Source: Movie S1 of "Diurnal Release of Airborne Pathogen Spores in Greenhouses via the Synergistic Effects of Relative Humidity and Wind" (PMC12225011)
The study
The authors work on Corynespora cassiicola, the fungus that causes target leaf spot of cucumber. They vary relative humidity and wind, in greenhouses, climate chambers and small observation chambers, and examine how the spores respond.

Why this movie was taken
It is part of the basic microscopy of spores during a humidity change. The fungus was grown at 25 °C for about 48 h on a small block of PDA medium fixed to the side of a sealed acrylic box, where humidity reaches about 100%. The box was then opened and calcium chloride, a desiccant, was added to lower the humidity during filming. Optical microscope view, one panel; no fluorescent marker or stain is described. Spores are long rods (about 122 by 7 µm) with cross-walls, mostly in chains of 2–4 at the tip of a conidiophore (stalk), joined at junction points. A red circle is drawn over one region. Frame interval and scale bar are not given.

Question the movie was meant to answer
What, if anything, happens to the shape, position and connections of the spores and hyphae as the surrounding air becomes drier?

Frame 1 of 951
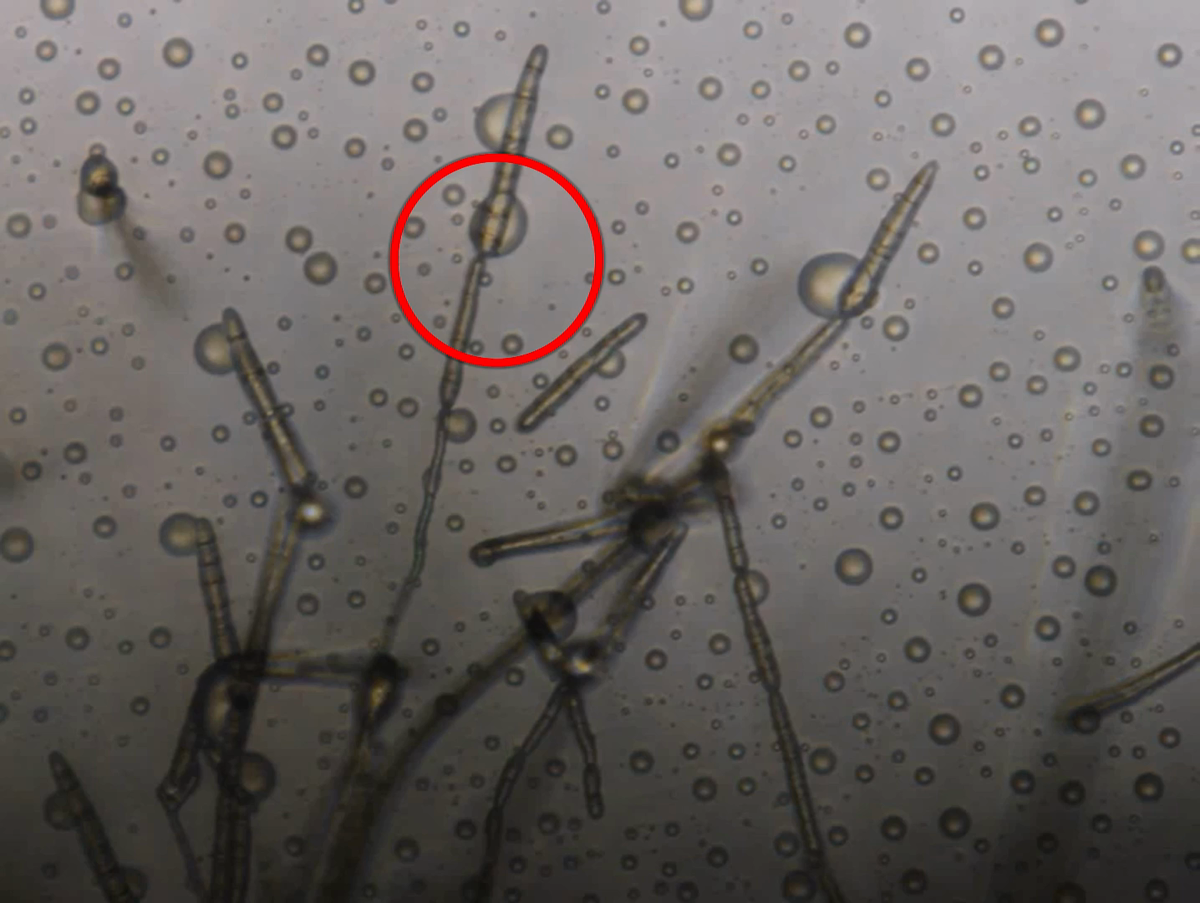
Corynespora cassiicola is holding its spores out in air that is still close to saturated. Stalks (conidiophores) rise from the colony toward the lower edge and carry chains of long conidia, each divided by cross-walls into a row of cells. Every spore meets its neighbour or its stalk at a narrow scar-like junction, which must hold while the spore matures and later give way for dispersal. With water freely available, turgor and hydrated walls should keep these cells extended. The spores here fit that: most are straight and evenly filled, with cross-walls visible in several, and the chain through the circle is continuous across its junction.

Condensed droplets cover the field, probably on the chamber wall, and some larger ones touch or overlap spores, including at the circled junction. They serve as a built-in humidity gauge, since they should shrink as the desiccant works. They could also pull on spores by capillarity, so not every later movement need come from the fungus.

One spore already lies with no visible attachment. The thin, wavy filament below the circled chain could be a germ tube or a slender hypha. Drying will test whether walls shrink, bend or twist unevenly, as in some other fungi, and whether that strains the junctions.

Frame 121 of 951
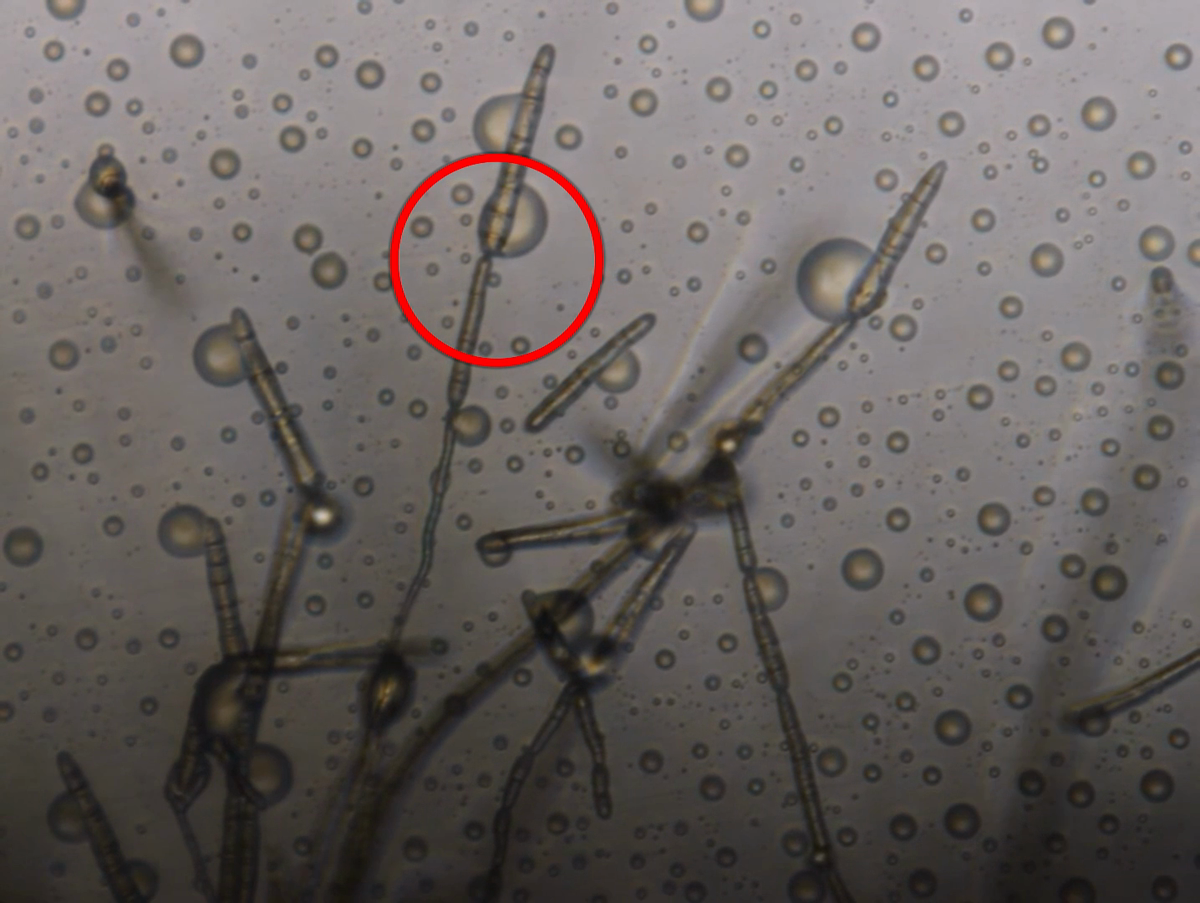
Attached conidia are already reorienting in abrupt steps, while most chains stay straight and connected. In the central cluster an out-of-focus spore shifts several times: its blurred end springs out near the middle of the interval, withdraws, and is out again by the end. On the left-hand stalk, the far end of the sideways spore, which already reached past the neighbouring dark node as a blur, tilts slightly early on. Both look like attached spores pivoting through depth, not growing. Such stop-and-start jumps suggest that stress builds and then slips, whether from uneven water loss in the wall or from water films that hold and let go; air disturbed by opening the box could also rock them. The slow drift shared by the field is not a fungal response.

The water balance at the wall turns within this interval. Droplets, including those beside spores, grow until roughly frames 60–80, so vapour is still condensing there, perhaps fed by moist medium and hyphae. Small free droplets then begin to shrink back toward their starting size, the first sign of drier air. The circled junction holds, and its spores show no bend, collapse or visible twist.

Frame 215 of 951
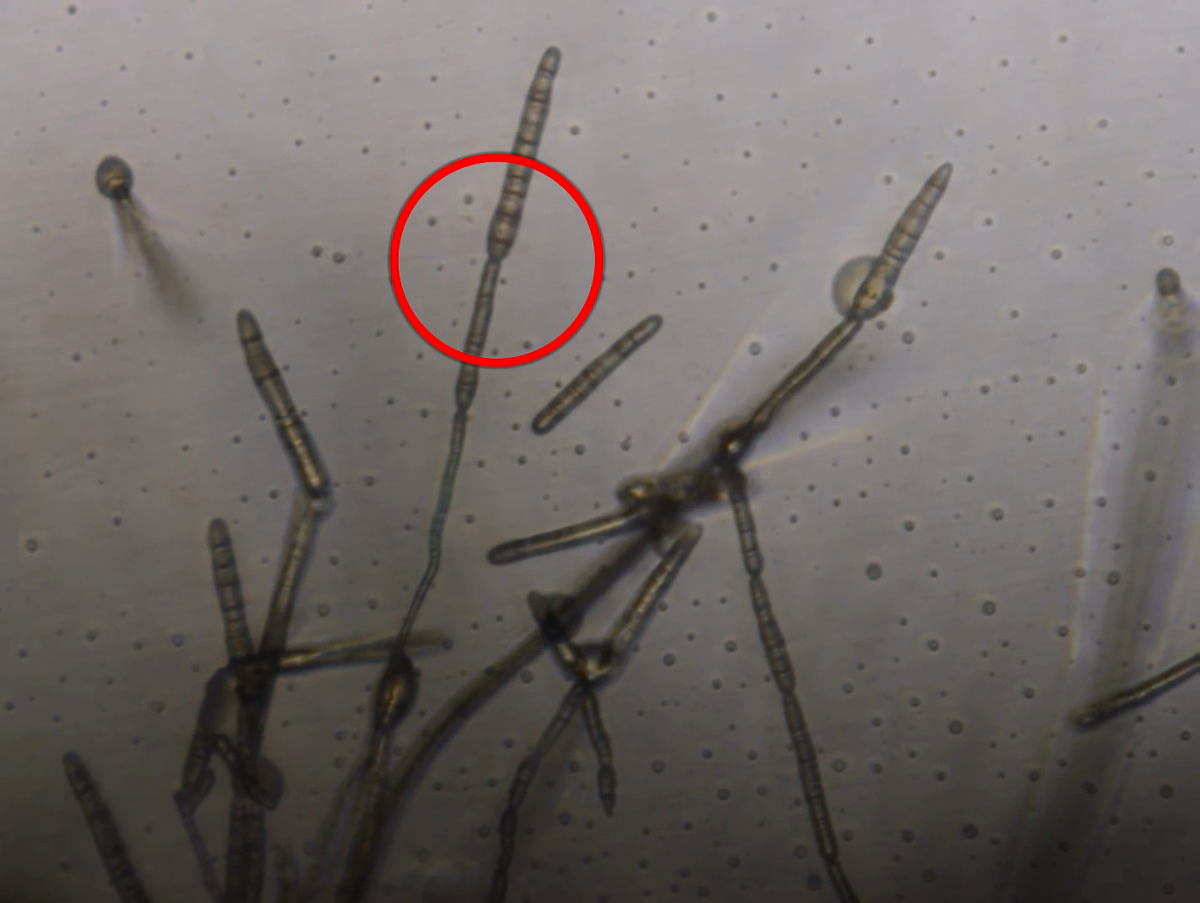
The air is now clearly drying, and the colony is losing its surface water before most of its spores visibly change posture. Small free droplets shrink steadily, then fast late in the interval. Larger droplets on spores last longer, probably because they hold more water, though moist cells could be feeding them. The one at the circled junction and the bead at the left-hand chain's bend go just before the end, but water still sits at the right-hand chain's junction, in the lower central group, around the base of the left-hand stalk and at the foot of the circled chain.

The clearest movement is in the central cluster. Over the last 25 frames or so, an out-of-focus spore swings through roughly 70°, passes over the sideways spore, and comes to lie along the stalk. It moves progressively and water still covers its pivot, so this looks less like one sudden capillary release than a turning at the base as walls dry unevenly. A retreating water film dragging the spore round remains possible.

The circled chain stays straight and joined after losing its droplet, so capillary force was not what held it together. Its upper spore now shows sharper cross-walls and slightly beaded edges. That could be early water loss, but removing the surrounding water also sharpens contrast.

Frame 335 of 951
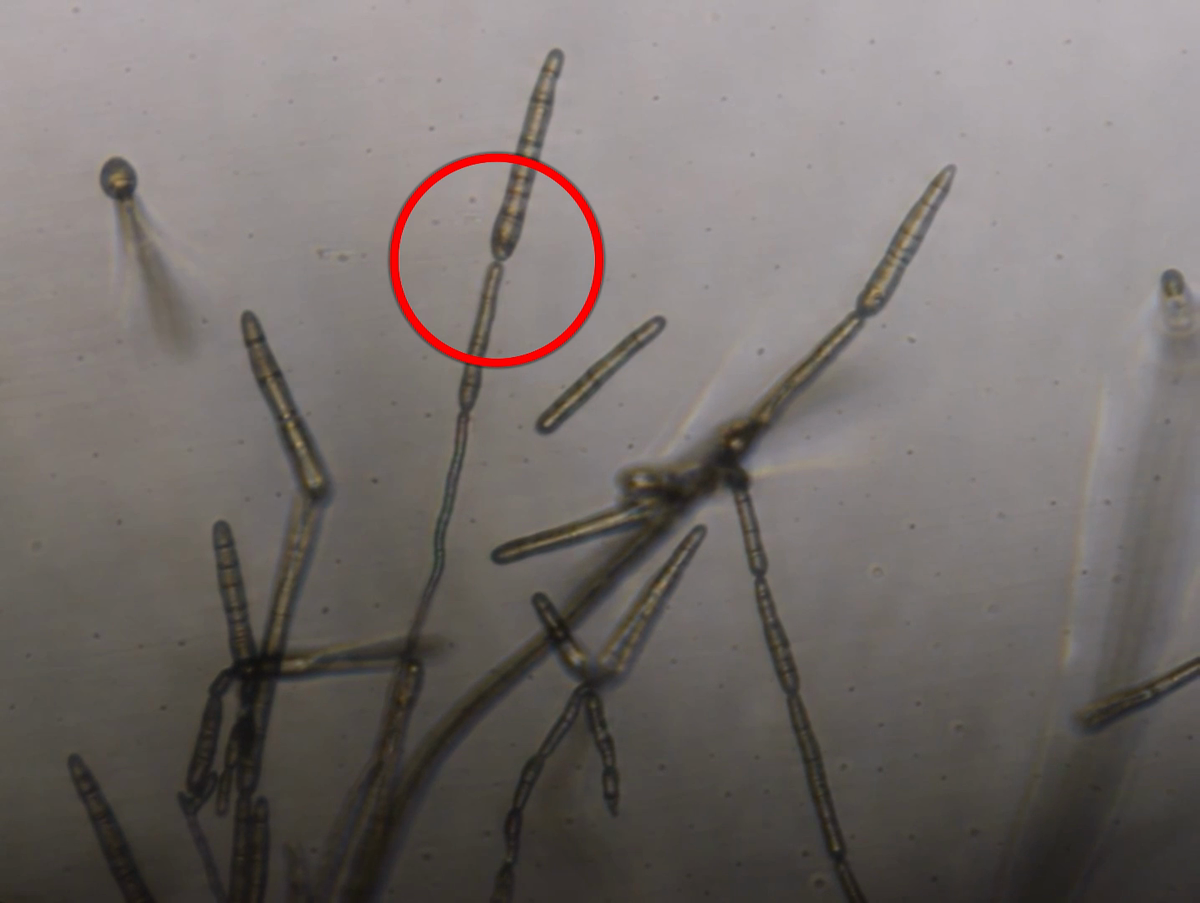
The drying has now reached the connections between spores. The last surface water goes early in the interval: the droplet at the right-hand chain's junction disappears, and so do dark masses in the lower central group, at the base of the left-hand stalk and at the foot of the circled chain, uncovering separate spores and slender cells. The "dark node" beside the left-hand stalk was largely water.

Afterward the spores hardly change posture beyond a small common drift. Losing these water films did not swing or release them, so capillarity was not holding most of this arrangement.

The circled junction does change late on: its once continuous outline becomes a slender, pale neck between two blunt spore ends, while the spores stay aligned. Water loss is probably shrinking the cells and thinning or parting the shared wall there, though a small focus shift could exaggerate the gap. The detached spore looks only very slightly slimmer, so dehydration has barely changed its shape. Separation is not yet shown.

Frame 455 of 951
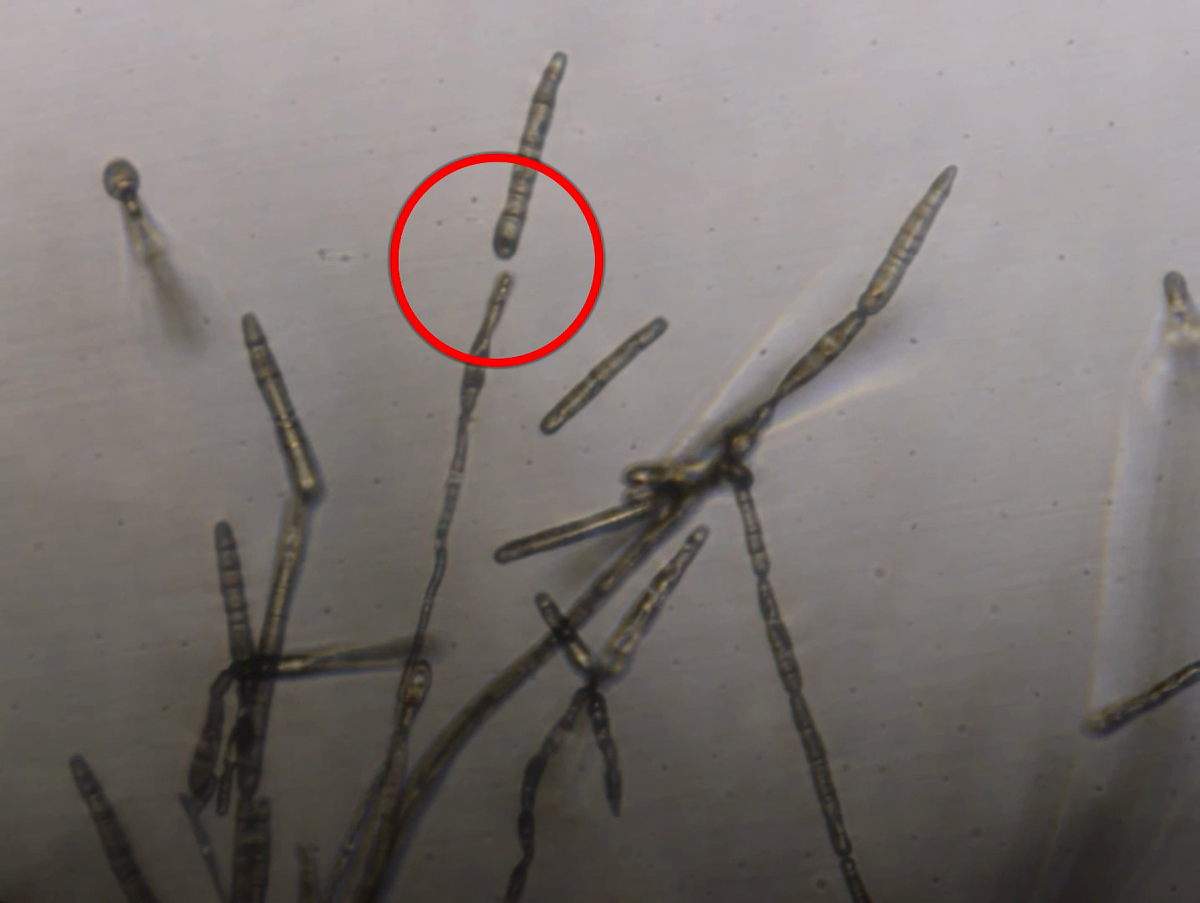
Drying has now separated the circled pair and is visibly deforming the cells. The pale neck seen earlier gives way to a clear, widening gap between two sharply focused ends, so this looks like true separation, probably by rupture of the thinned wall at the junction. The upper spore barely moves while the lower spore's tip draws back, suggesting that shrinkage pulled the joint apart. The freed spore is probably adhering to the chamber wall, which would anchor it against that pull.

The lower spore narrows unevenly, and in the right-hand chain the spore below the terminal one changes from an even rod to a pinched, ribbon-like form. Water loss is probably making thin walls buckle inward between the stiffer cross-walls; some segments may also be twisting, though flattening alone could look similar. The filament beneath the circled chain becomes more segmented too. The terminal right-hand spore keeps its shape and attachment, so cells and junctions differ in their response to drying.

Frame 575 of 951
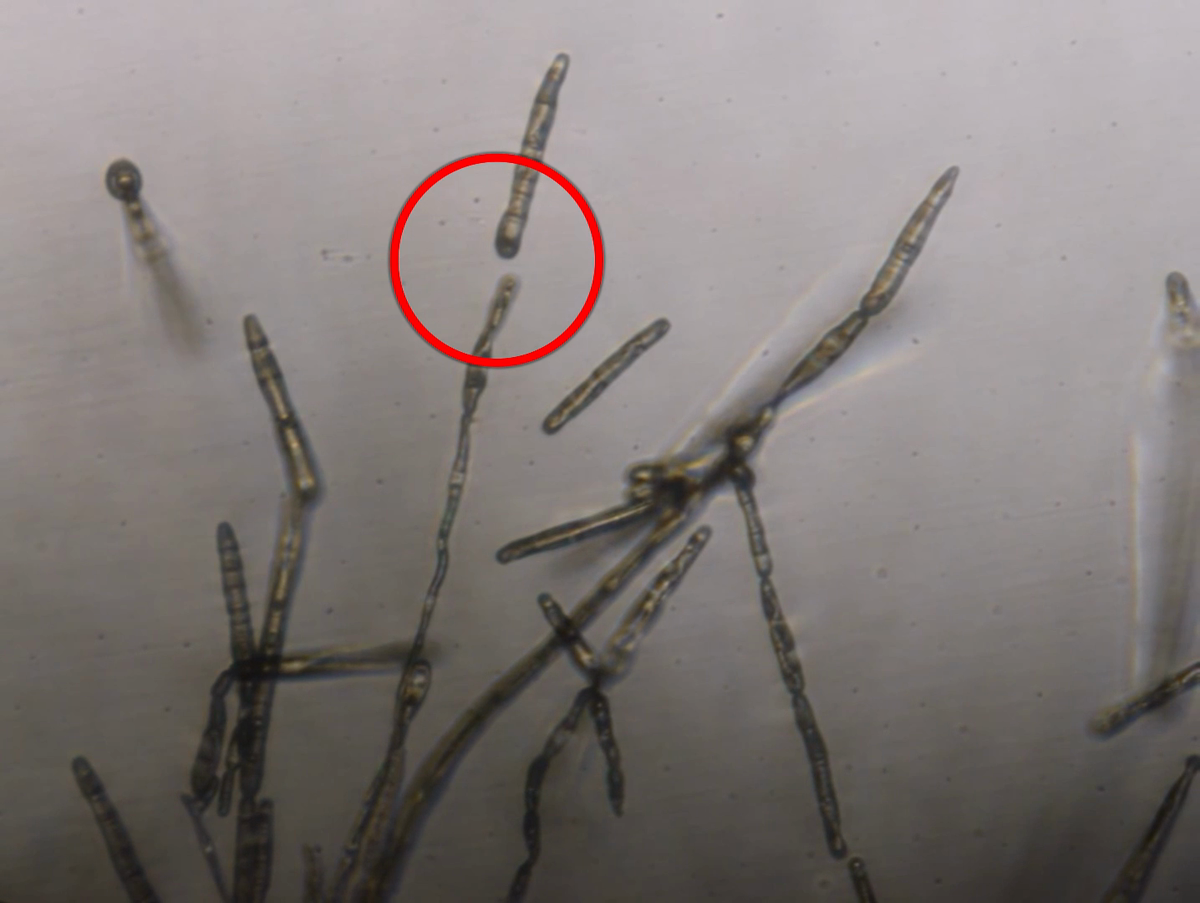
Drying has now parted a second junction, so the break in the circled pair is not a one-off. In the long chain running toward the colony from the central cluster, the spore nearest the base was still joined by a pale neck. That neck opens early in the interval, and the two ends then move apart and slightly out of line. As in the circled pair, shrinkage has probably loaded a thin shared wall until it failed, though a bend in the chain could have helped. The circled gap also widens, by nearly half, as the lower spore's tip keeps drawing back, so that spore is still shortening or bending.

Spores in the basal chain become more notched, with bright patches between cross-walls, suggesting inward-folding walls and shrinking contents. In the left-hand chain a dark band appears at one cross-wall within two frames, which looks more like a sudden wall buckle or gas forming than steady shrinkage. The terminal right-hand spore, previously unchanged, now looks slimmer and uneven but stays attached.

At the right margin a defocused spore jumps early, then vanishes within two frames as a sharp, tapered spore appears beside it. This is probably the same spore snapping into the focal plane as its stalk or joint releases stored strain.

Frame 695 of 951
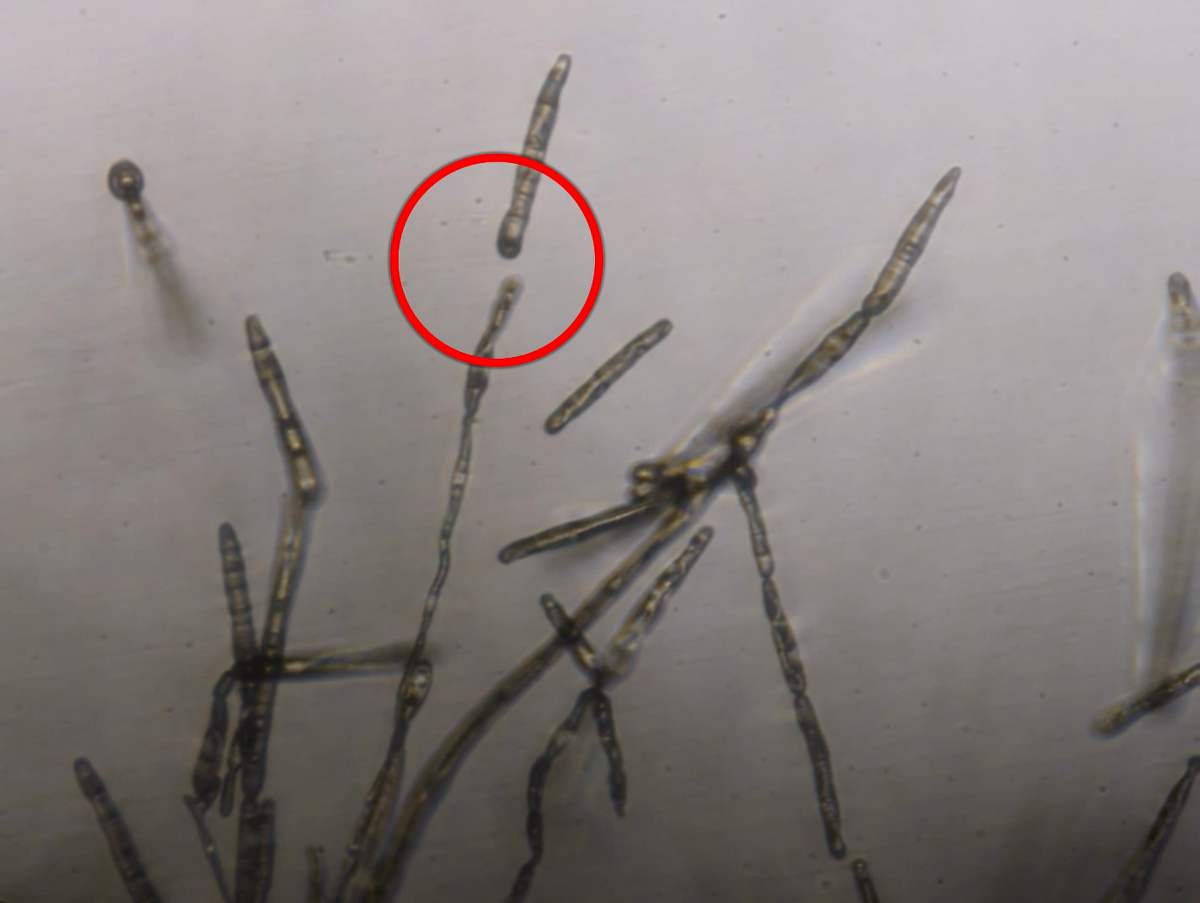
Most of the colony now holds its outline, while single cells inside it change abruptly. The left-hand chain shows this best: the spore above its bent junction already carried one dark band, and a second appears at another point along it within two frames, cutting its bright interior into sharp blocks. Cells walled off from one another by cross-walls are therefore responding one at a time. So quick a change suggests a threshold event, such as a side wall snapping inward or gas forming under tension, better than smooth shrinkage of the contents. A slight rotation is less likely because the outline and the neighbouring cells do not move with it.

No further junction visibly parts, and the bent left-hand junction and the terminal right-hand spore stay attached. Both existing breaks still widen slowly: the circled gap grows only slightly, but the ends near the colony move noticeably farther apart. Shrinkage strain is therefore still being worked out in the chains. The freed circled spore keeps its place against the chamber wall, so separation alone has not dispersed it; adhesion to the wall remains the likely reason.

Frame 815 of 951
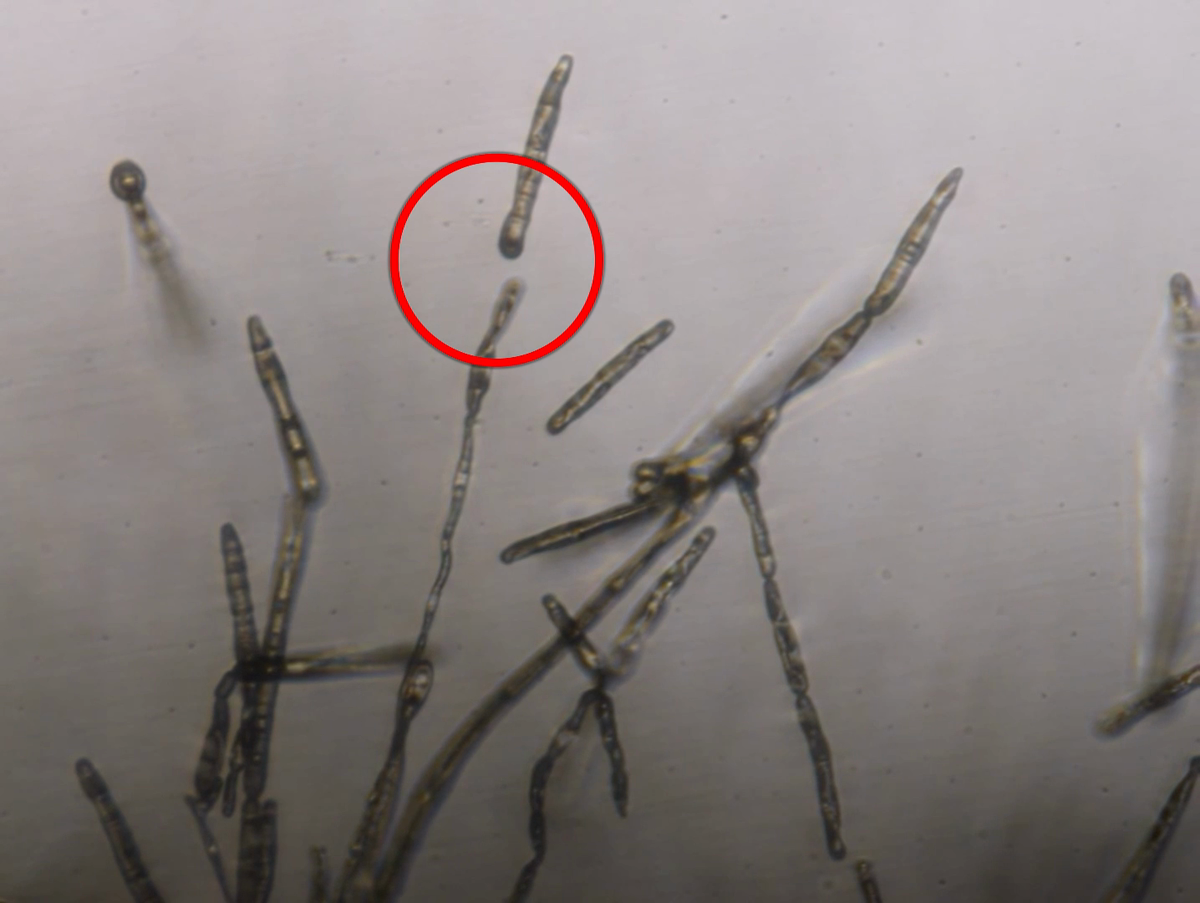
The colony is close to a stable dried state, but one chain is still moving. At the break near the colony, the ends separate by about half as much again. The lower piece only keeps pace with residue specks on the chamber wall, so it is probably stuck there, while the end of the chain hanging from the central cluster lags behind and falls out of line. That chain is probably still bending or shortening as it dries. The circled gap hardly changes, and the bent left-hand junction and the terminal right-hand spore stay joined.

The bright and dark blocks in the left-hand chain persist almost unchanged. This argues against continuing rotation of that spore and fits cells that have settled into a new state, but does not separate folded walls from internal gas. No cell visibly refills or straightens, so nothing suggests rehydration from the medium. Humidity itself is not measured here.

The freed circled spore still does not leave, and it too shifts only as the wall does. Drying can open a joint, but removing the spore probably needs a further force, such as moving air, especially if it adheres to the wall.

